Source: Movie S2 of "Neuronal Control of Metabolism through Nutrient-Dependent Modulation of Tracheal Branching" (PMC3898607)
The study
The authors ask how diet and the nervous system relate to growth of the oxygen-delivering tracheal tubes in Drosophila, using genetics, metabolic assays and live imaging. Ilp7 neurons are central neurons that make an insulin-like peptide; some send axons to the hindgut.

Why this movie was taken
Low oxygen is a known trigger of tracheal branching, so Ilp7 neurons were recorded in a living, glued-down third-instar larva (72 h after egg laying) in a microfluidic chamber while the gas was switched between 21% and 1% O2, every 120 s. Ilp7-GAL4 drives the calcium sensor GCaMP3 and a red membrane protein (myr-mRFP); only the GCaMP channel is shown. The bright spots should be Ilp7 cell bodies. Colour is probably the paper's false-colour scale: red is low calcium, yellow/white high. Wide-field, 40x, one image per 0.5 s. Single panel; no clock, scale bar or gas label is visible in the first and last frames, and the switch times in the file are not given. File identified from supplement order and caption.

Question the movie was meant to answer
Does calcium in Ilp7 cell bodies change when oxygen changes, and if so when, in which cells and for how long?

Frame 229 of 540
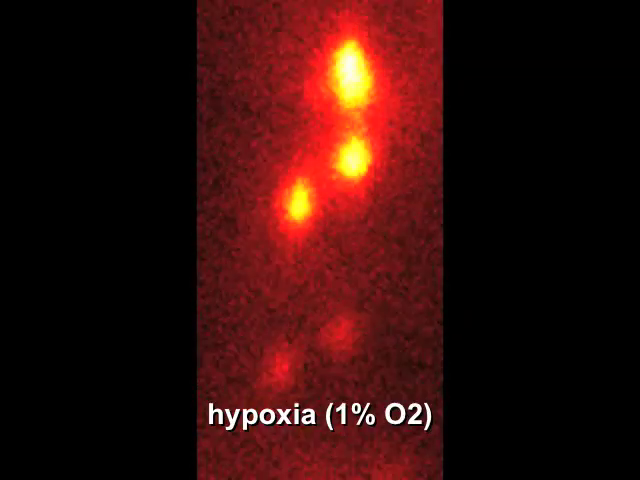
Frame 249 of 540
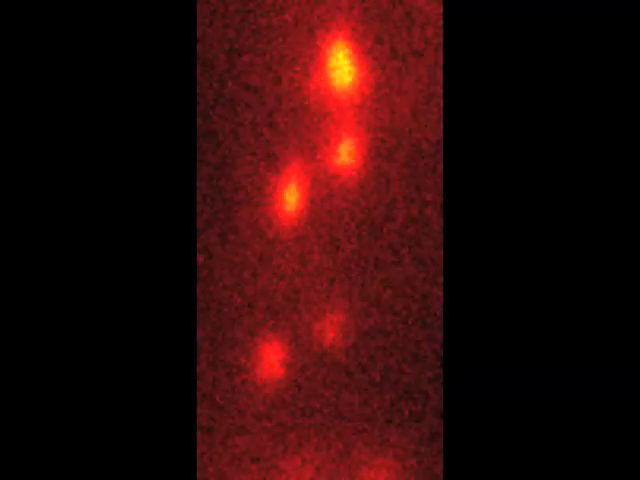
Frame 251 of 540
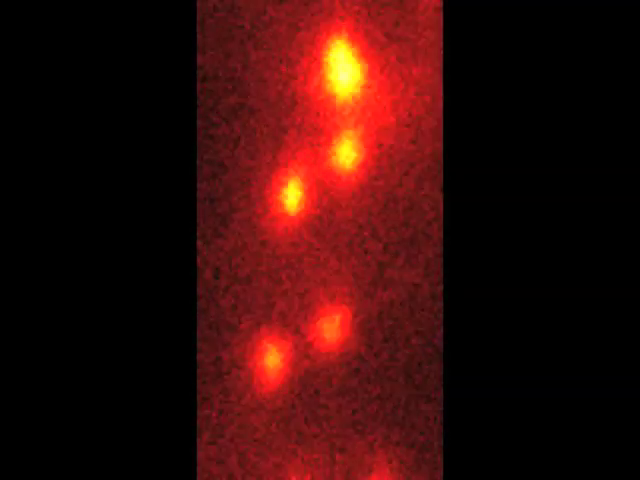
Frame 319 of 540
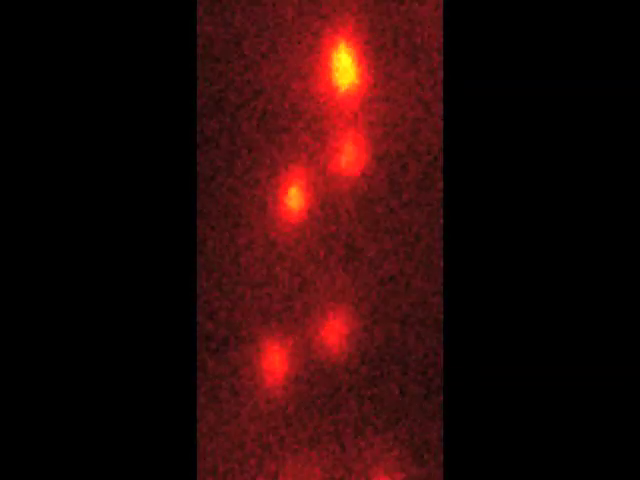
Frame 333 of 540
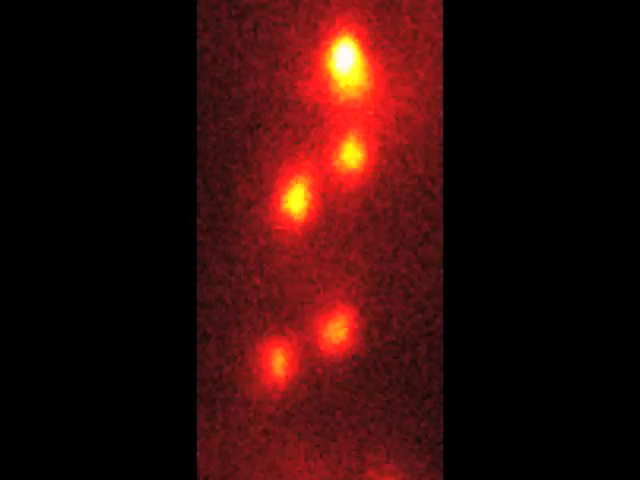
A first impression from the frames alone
Hypoxia turns Ilp7 activity into recurrent population bursts with near-silent pauses and abrupt restarts, not a smooth plateau. Frames: the grouped cells rise steeply by frame 229, peak repeatedly and dip together at 249, 319-323 and 349-353. They restart within one or two frames (249 to 251, 353 to 354). At 323 they are almost as dim as in normoxia although oxygen is still low. Established knowledge: patterned bursts and steady firing can differ in how well they release peptide. Inference: low oxygen probably gates a bursting circuit, or unmasks intrinsic bursting, in insulin-peptide neurons. A graded sensor output or loss of ATP would not by itself predict full falls followed by one-frame restarts. The 5 to 9 s interval overlaps the published range for fictive crawling waves, so motor drive or struggling could pace it.

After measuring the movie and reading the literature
Low oxygen makes insulin neurons pulse together
In 1% oxygen three grouped insulin-peptide neurons in one fly larva brightened and dimmed together every several seconds instead of staying steadily bright, but the original paper already plots such pulses and says that some animals respond this way.

The test that would settle the finding, the red reference channel, is not in the movie, and muscle contraction was not recorded. What follows describes five cells of one larva.

The cells do pulse in low oxygen. In 180 hypoxic frames the three grouped cells made 9, 11 and 8 peaks and the distant pair 8 and 5, against 6, 2, 4, 1 and 0 before and none after oxygen returned. Early peaks came about 12 frames apart, nearer 8 s than 6 s because each 120-s epoch fills 180 movie frames. The rhythm is recurrent, not clock-like.

Nine dips in the group mean were shared by 7, 9 and 9 of 9 in the three grouped cells. That is partly circular, as they define the mean. The distant cells joined only 4 and 3 of 9, no better than chance. Scattered light inflates the synchrony: group correlations of 0.73-0.80 fall to 0.44-0.62 when local light is removed. They remain well above normoxia (at most 0.08), so hypoxic co-fluctuation survives. Yet one distant cell then correlates with the group nearly as well (0.39-0.54), so a clean group-versus-pair division is not supported.

Movement is an unlikely main cause. Restarts have no extra displacement, and at frame 228 the group is bright while the pair is low. Weak links with spot width and displacement leave room for minor defocus.

Two details weaken. Pauses are not near-silent: background fell by about a third, and corrected group troughs at 249, 323 and 353 stay about 1.5-2.4 times the normoxic floor. Restarts are often quick, half height in 1-3 frames in 6 of 8, but slow in two, including the one after frame 322.

Hypoxia does not create bursting. Four of five cells burst spontaneously in 21% oxygen, and five of five did so after yeast in Movie S1, though shared light contributes to correlation there. The simplest account is that low oxygen increases the rate, size and overlap of an existing pattern. The mechanism is untested. The crawling-wave match is poor, because 5.8-8.1 s belongs to isolated nervous systems and intact larvae cycle in 1-2 s.

The paper already has the core. Its text says some animals mainly showed transient peaks; Fig. S6B shows bursting beside tonic cells, about three of six each, and Fig. S6C shows deep falls in four of four hypoxic epochs in one larva. Left over are a correlation and an interval from one larva.

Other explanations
1. Movement or focus as main cause (below 10%). The red-channel test is missing. Against: C2+C3 signal versus dx 0.04, dy 0.02; movement at restarts 1.51 versus 1.70 px elsewhere in hypoxia and 2.89 in normoxia (tracking noise is greater when cells are dim); at 228 C1-3 are 498, 531, 402 while C4-5 are 129, 149, and 212 shows another pattern. For: signal change versus displacement 0.18 and C3 width versus signal -0.40, weak hints of some defocus.

2. Falling background deepens raw dips (about 90% that it contributes). Corner fell about 36% and recovered. It changes depth, not presence.

3. Spilled or out-of-focus light inflates synchrony (about 85% that it contributes). Ring subtraction cuts group r from 0.73-0.80 to 0.44-0.62; some synchrony survives.

4. Motor drive or struggling (about 25%, untested). Isolated-CNS cycles are 8.1 s forward and 5.8 s backward, overlapping the interval; intact larvae crawl at 0.98 and 1.79 s. No displacement follows bursts, but the larva is glued and motor output was not scored.

5. Intrinsic hypoxic depolarisation (about 35%, untested, not exclusive of 1-4).

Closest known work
Nearest: PMC3898607 (opened), the source. Same movie and cells; reports transient peaks in hypoxia and plots co-varying falls (S6C). Left as new: only an explicit cell-to-cell correlation, an interval, and weaker participation of the distant pair, from 1 larva.
PMC4637366 (opened): fictive motor waves in isolated larval CNS, 5.8-8.1 s in bouts; different cells, no hypoxia result found.
PMC4918770, PMC11965661, PMC9018013 (not opened; openings): larval CNS or motor rhythms, not Ilp7 and oxygen.
PMC10572325 (not opened): bursting and spiking in cold sensors; different stimulus.
Checks returned no later Ilp7 hypoxia recording.

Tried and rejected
Drift, focus and common dimming as main cause. Duplicate frames: none, no near-zero frame difference. Gaussian amplitude fits drifted off the upper cell and were noisy, so tracked box means and local rings were used. Strict periodicity: autocorrelation only 0.11 at lag 11. Silence between bursts: rejected. A clean group/pair split: not supported by ring-subtracted correlations. Red-channel ratio, contraction scoring and synaptic block: cannot be run here.

